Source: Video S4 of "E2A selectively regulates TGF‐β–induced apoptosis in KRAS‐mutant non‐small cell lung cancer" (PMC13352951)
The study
The authors use siRNA to reduce the transcription factor E2A in cultured non-small cell lung cancer lines, add TGF-β1, and examine how the cells respond.

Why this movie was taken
It is one of four time-lapse films of A549 cells (human lung adenocarcinoma, mutant KRAS) given control or E2A siRNA, with or without TGF-β1. This one is labelled E2A siRNA plus TGF-β1 (5 ng/mL). Green is NucView 488, a DEVD-based substrate that becomes fluorescent where caspase-3 is active; the grey image is transmitted light and shows cell outlines. Single panel, IncuCyte live imaging inside an incubator. The methods give one image every 2 h, but this file has only about 9 distinct frames; its printed clock runs from day 0, 0:00 to day 1, 8:00 (32 h). How clock zero relates to TGF-β1 addition is not stated. Scale bar 60 µm.

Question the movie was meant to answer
Does caspase-3 activity change over time in these cells, in which cells and when, and does cell appearance change?

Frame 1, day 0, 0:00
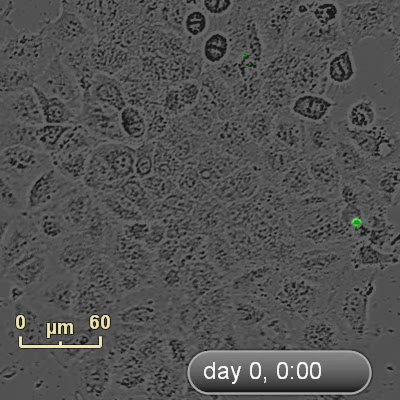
A549 cells are adenocarcinoma cells that grow as an adherent epithelial sheet, with mutant KRAS favouring growth and survival. TGF-β1 binds its receptors and activates SMAD2/3, which enter the nucleus with SMAD4 and work with partner transcription factors. In other epithelia, and in A549 itself, the outcome can be growth arrest, epithelial-mesenchymal transition (EMT) or, in some contexts, apoptosis. E2A, a bHLH factor that binds E-boxes, is linked to EMT and may help decide between these outcomes; here siRNA has lowered it. NucView reports the death branch: executioner caspase cleaves its DEVD peptide, freeing a dye that binds DNA, so a bright nucleus marks a cell already committed or dead.

At clock zero the population is mostly alive and still cycling. Most cells are flat, spread and in contact, with nucleoli visible in some nuclei and a few cell-free gaps. Several cells near one edge of the sheet have rounded up around a dark central bar, most likely chromosomes aligned at metaphase, so any TGF-β1 arrest is not complete. Caspase-3 activity is rare: one compact, strongly labelled body, probably a condensed apoptotic nucleus, and faint flecks over another cell. This is the baseline, although TGF-β1 exposure may already have begun.

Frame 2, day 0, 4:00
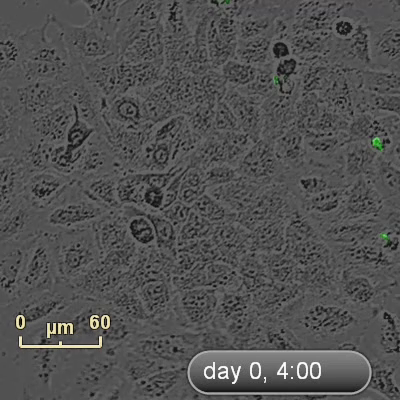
Over these four hours most A549 cells stay alive and keep dividing, while caspase-3 activation remains a sparse, cell-by-cell event. The rounded cells with central bars, prominent near the sheet edge at clock zero, are gone, and flat cells occupy that region. They most likely finished mitosis and respread, since mitosis in such lines takes about an hour, though the divisions themselves fell between frames. Flat cells also cover the sliver of the neighbouring gap that is still in view, consistent with daughters and neighbours spreading; the rest of the gap has drifted out of the field. A few other cells are now rounded, one with a central bar, so entry into mitosis continues.

The whole field has shifted by about 25 µm, and two of the NucView signals fit the same dying cells as before. One further cell has become strongly labelled, its signal irregular and clumped, suggesting condensed or fragmenting DNA. It lies where a rounded, speckled, unlabelled cell without a clear bar sat beside the mitotic cells, so that cell was probably already dying rather than dividing. A signal at the upper border has simply moved into view. Compact dark bodies beside the weakly labelled cell lack label and could be shrinking or rounded cells. No population-wide apoptosis or clear EMT elongation is visible yet.

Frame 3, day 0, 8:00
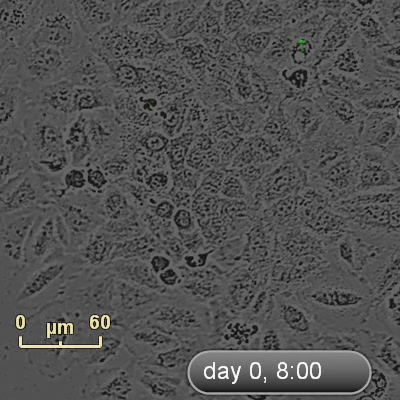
The A549 population is probably still dividing, and caspase-3 activation has not spread. Three pairs of compact, rounded cells now sit side by side in or near the middle of the sheet. The central pair lies where a rounded cell with a central bar was at 4:00; matched size and close contact suggest its two daughters before they flatten, although cytokinesis fell between frames. The other two pairs lie where cells were still spread at 4:00. They could also be fresh divisions, since rounding and cleavage fit within four hours, or cells in retraction: one pair has ragged edges and a thin process. A tapered, dark cell beside the lowest pair and a beaded cluster may also be retracting or fragmenting, but neither carries NucView label, so shape alone does not establish apoptosis.

The two bright NucView bodies from 4:00 are no longer visible. Both lay by the border toward which the field has since shifted, and dying cells often detach, so this need not mean recovery. Weak label remains on a ring-shaped remnant, probably the earlier weakly labelled cell, and on a small dark body elsewhere. Most neighbours remain spread. A few spindle-shaped cells are present, but similar ones were seen earlier, so there is no clear EMT. Any E2A-dependent TGF-β1 response is not yet a synchronous death programme.

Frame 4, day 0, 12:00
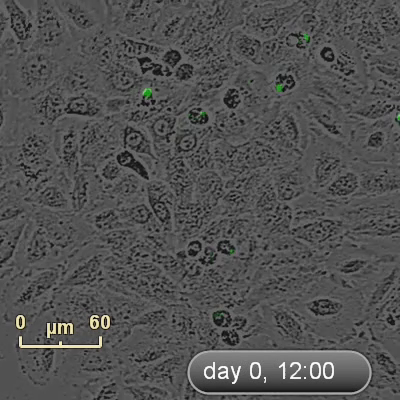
More A549 cells are now entering the caspase-3 branch, but one by one: NucView marks about seven sites instead of two, some faint and one at the border that may have shifted into view. The small, weakly labelled body has probably become the brightest, consistent with more freed dye binding condensed DNA. The dark, tailed cell beside the ring-shaped remnant was unlabelled at 8:00 and is probably the rounded, granular cell now carrying label on one side, so retraction may precede detectable signal. The beaded cluster near the lower sheet has probably become three rounded bodies, one weakly labelled, strengthening the case that it was dying.

The rounded pairs seem to have had different fates. Spread, unlabelled cells now lie where the central pair was, as expected of daughters that have flattened after division. The ragged pair has also given way to spread cells, by flattening or by detaching. The lower pair and its tapered neighbour may be the trio of rounded bodies now lying roughly 30 µm away, two of them faintly labelled, but that distance leaves their identity open.

Staggered onset fits cells crossing the caspase threshold individually, perhaps as TGF-β1 signalling with lowered E2A shifts the balance of pro- and anti-death proteins; this film alone cannot test that. New compact, unlabelled cells in the upper sheet could be dividing or retracting. Most neighbours remain spread, and isolated dense, tapered cells do not establish EMT.

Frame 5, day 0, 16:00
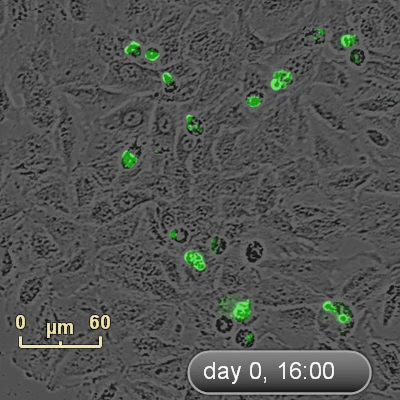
Caspase-3 activation has accelerated: NucView now marks about 16 to 20 sites, up from seven, and the labelled area has grown about twelvefold, as expected when more executioner caspase frees more dye onto condensing DNA. Deaths are still staggered, with weakly, strongly and unlabelled rounded cells side by side, including in the lower clusters. The dense, tapered cell left of centre has probably become the labelled, contracted body there, so retraction again seems to precede detectable caspase activity. Toward the lower right, a cell that was spread four hours ago now holds bright, separate bodies, suggesting nuclear fragmentation. In the lower cluster one strongly labelled cell has a diffuse haze of label beside its nucleus, possibly dye or DNA escaping as membranes weaken, though a loose cell out of focus could look similar.

The compact cells that were unlabelled in the upper sheet at 12:00 now probably carry label, which favours retraction over division for them. Rounding alone therefore does not tell mitosis from death here; some could be sisters dying after division, but lineage is unproven. Most neighbours remain flat, without clear EMT. A delayed, gene-expression-dependent response to TGF-β1 would fit, but needs the companion films to test.

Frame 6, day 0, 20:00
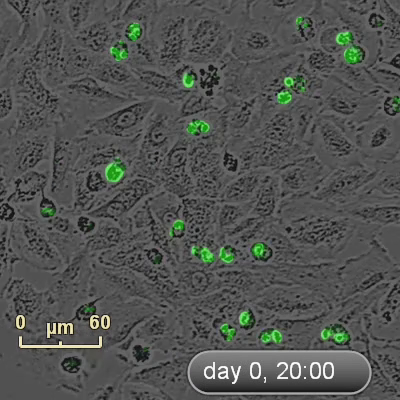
Caspase-3 activation is still recruiting A549 cells and is now progressing within those already dying. NucView marks just over 20 sites, up from 16 to 20, plus a few faint ones. The unlabelled rounded cell in the central row is now probably the strongly labelled one there, and its weakly labelled neighbour has brightened. This again suggests that rounding precedes detectable caspase activity. In several dying cells the label occupies separate round bodies, as expected when caspase-3 frees the nuclease CAD from its inhibitor and chromatin condenses and breaks up.

One dying cell in the upper-right group now has a pale, rounded balloon beside its bright nucleus, the first clear swelling in the film. Water entry through a failing membrane, as in secondary necrosis, would explain it, but a large bleb is also possible. The haze beside the lower-cluster cell has gone, leaving compact label.

New retraction now reaches the left and lower-left sheet, which was almost free of label. One contracted cell there stays tethered by a thin process and carries weak signal. In the upper sheet, an unlabelled cell has broken into a cluster of dark blebs, so its caspase activity may still be below detection, or it may be dying another way. Most neighbours remain flat and attached without consistent elongation, so sensitivity differs between cells and EMT is still not evident.

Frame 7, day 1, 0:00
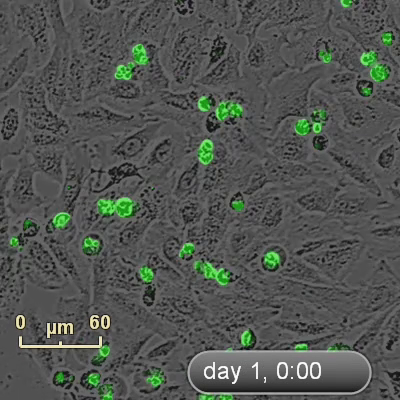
Caspase-3 activation is still spreading: NucView now marks about 35 sites, up from just over 20, and most of the gain comes from A549 cells that had already contracted or blebbed. The blebbed, unlabelled cell in the upper sheet is now probably the strongly labelled pair of bodies there, so the alternative I raised, death by another route, looks less likely. Blebbing may need little caspase activity, since in other cells cleaved ROCK1 drives contraction and blebbing through myosin (PMC8087448), whereas NucView must accumulate on DNA to be seen.

The dark cell beside the large labelled body left of centre has also become bright, and the lone contracted cell near the centre is now labelled on one side. The lower-left sheet, weakly labelled before, now holds several bright, clumped nuclei, and at least one dying cell there has swollen into a pale sphere. The balloon in the upper-right group is no longer visible, while its nucleus stays bright, so swelling appears brief, ending in rupture or collapse. New recruits are probably coming: a dark cell left of centre has shrunk onto branching processes without label. Many neighbours remain flat and attached, without consistent elongation.

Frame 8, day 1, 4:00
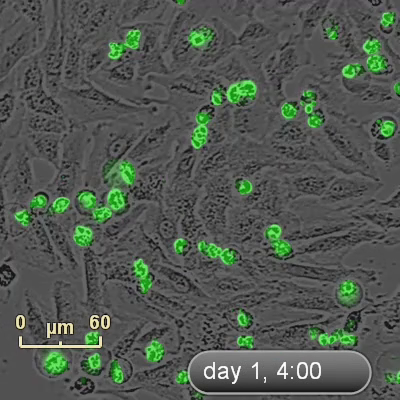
Caspase-3 activation is still gaining cells, and more dying A549 cells appear to be losing volume control. NucView marks roughly 45 to 50 sites, up from about 35, though a few at the borders may have shifted into view. Recruitment again follows contraction: unlabelled dark cells beneath the upper central cluster, in the upper-right group and in the lower sheet have probably become bright. The branching cell left of centre has probably become the new labelled body there with a diffuse haze around it.

Swelling now shows at several places. One contracted cell at the lower left has probably ballooned into a pale sphere about 30 µm across around its labelled nucleus, another sphere, filled with diffuse label, lies at the lower right, and an unlabelled balloon adjoins a dying cell in the upper-right group. This suggests secondary necrosis as ion balance fails. Gasdermin E could contribute: caspase-3 cleaves it to a fragment that targets the plasma membrane in other cells (PMC5216131), although secondary necrosis can also occur without it (PMC12697764). Many spread neighbours remain unlabelled. Some are long and aligned, but not consistently enough to establish EMT.

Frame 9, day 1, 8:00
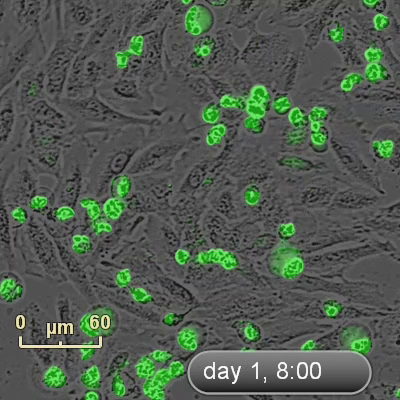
Caspase-3 activation has kept spreading to the last frame, and more dying A549 cells are failing osmotically. NucView marks roughly 60 sites, up from 45 to 50, with a new bright cluster at the bottom of the sheet; the dark, unlabelled cell at the left edge is now labelled, again after contraction. The lower cell of the pair right of centre has swollen into a pale sphere with diffuse label, and similar spheres lie near the upper border and along the lower sheet. This supports secondary necrosis, probably as ion balance fails and dye or DNA spreads beyond the condensed nucleus. The earlier haze left of centre has gone, perhaps by leakage, leaving a compact labelled nucleus.

Faint label now appears over several cells that are still spread, so contraction may not always precede caspase activity, as I had implied; overlying debris or autofluorescence could also explain it. Many neighbours still survive unlabelled, some elongated, without clear EMT. Whether E2A loss, TGF-β1 or both drive this death needs the companion films.

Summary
A549 cells, with E2A lowered by siRNA and TGF-β1 in the medium, moved from a growing sheet to asynchronous apoptosis among survivors. TGF-β1 is known to act through SMADs and changed gene expression; a delayed response would fit, although clock zero may not be the time of addition. At 0:00 rounded cells, probably mitotic, sat among flat, connected neighbours, and caspase-3 activity was rare. It stayed rare through 8:00, while some cells contracted or beaded without label. NucView then marked about 7 sites at 12:00, 16 to 20 at 16:00, just over 20 at 20:00, 35 at day 1, 0:00, 45 to 50 at 4:00 and 60 at 8:00; labelled area grew about twelvefold from 12:00 to 16:00 and about sixfold more by the end. These are labelled bodies, not cells: fragmented nuclei inflate the count, dead cells accumulate and the field drifts. Dying cells typically rounded, gained label, then showed clumped nuclei; some ballooned, first at 20:00 and at more places from day 1, 4:00, suggesting secondary necrosis. Many spread cells remained unlabelled at 32 h.

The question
Yes: caspase-3 activity rises over time, which the movie shows clearly. It is sparse at 0:00 to 8:00, clearly increased by 12:00 to 16:00, and widespread by day 1, 8:00. Activation occurs cell by cell, mostly in contracted or rounded cells, often near others that are dying. Appearance also changes: dying cells shrink, bleb, fragment and sometimes swell, while survivors stay attached and some look longer. Which living cells will die is answered only partly, because 4 h gaps and drift make tracking uncertain, and rounding alone does not separate mitosis from death. This movie alone cannot assign the cause, but the companion films can be compared on the same clock. At day 1, 8:00 they show about 10 labelled sites with E2A siRNA alone, about 5 with control siRNA plus TGF-β1 and about 1 in the remaining film, presumably control siRNA alone. Labelled area here is about 15-fold that of E2A siRNA alone and 30-fold that of TGF-β1 with control siRNA. The extensive death thus goes with the combination, far beyond the sum of the two. Each condition is one field, cell density differs, and this field already held a few labelled cells at clock zero, so replicates are needed.

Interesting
Contraction often seems to precede label, for example in the branching cell at day 1, 0:00, probably labelled by 4:00. Low caspase activity or upstream cytoskeletal change could explain this; so could slow dye accumulation. Confidence is moderate, and faint label over spread cells at day 1, 8:00 is a possible exception. Imaging every 5 to 10 min with a FRET caspase sensor, with and without caspase or ROCK inhibitors, would test it.

Some labelled cells become pale spheres, some with diffuse signal, most clearly at day 1, 8:00. The balloon first seen at 20:00 was gone four hours later, so swelling is brief and 4 h sampling probably misses many cases. This suggests membrane failure, possibly through gasdermin E, which caspase-3 cleaves (PMC5216131), though secondary necrosis can occur without it (PMC12697764). Confidence is moderate for secondary necrosis and low for gasdermin E. Propidium iodide, LDH release and GSDME knockout would test it.

Survivors look longer and more separated at day 1, 8:00 than at 0:00. Local alignment of the unlabelled sheet (0 for none, 1 for perfect) rises from 0.17 to 0.31; with TGF-β1 and control siRNA it rises from 0.19 to 0.28, with E2A siRNA alone from 0.22 to 0.28, and in the presumed control from 0.16 to 0.21. Partial EMT is possible, as is spreading into vacated space. Confidence is low. Segmented cell shapes in replicate fields, with E-cadherin and vimentin staining of survivors, would test it.

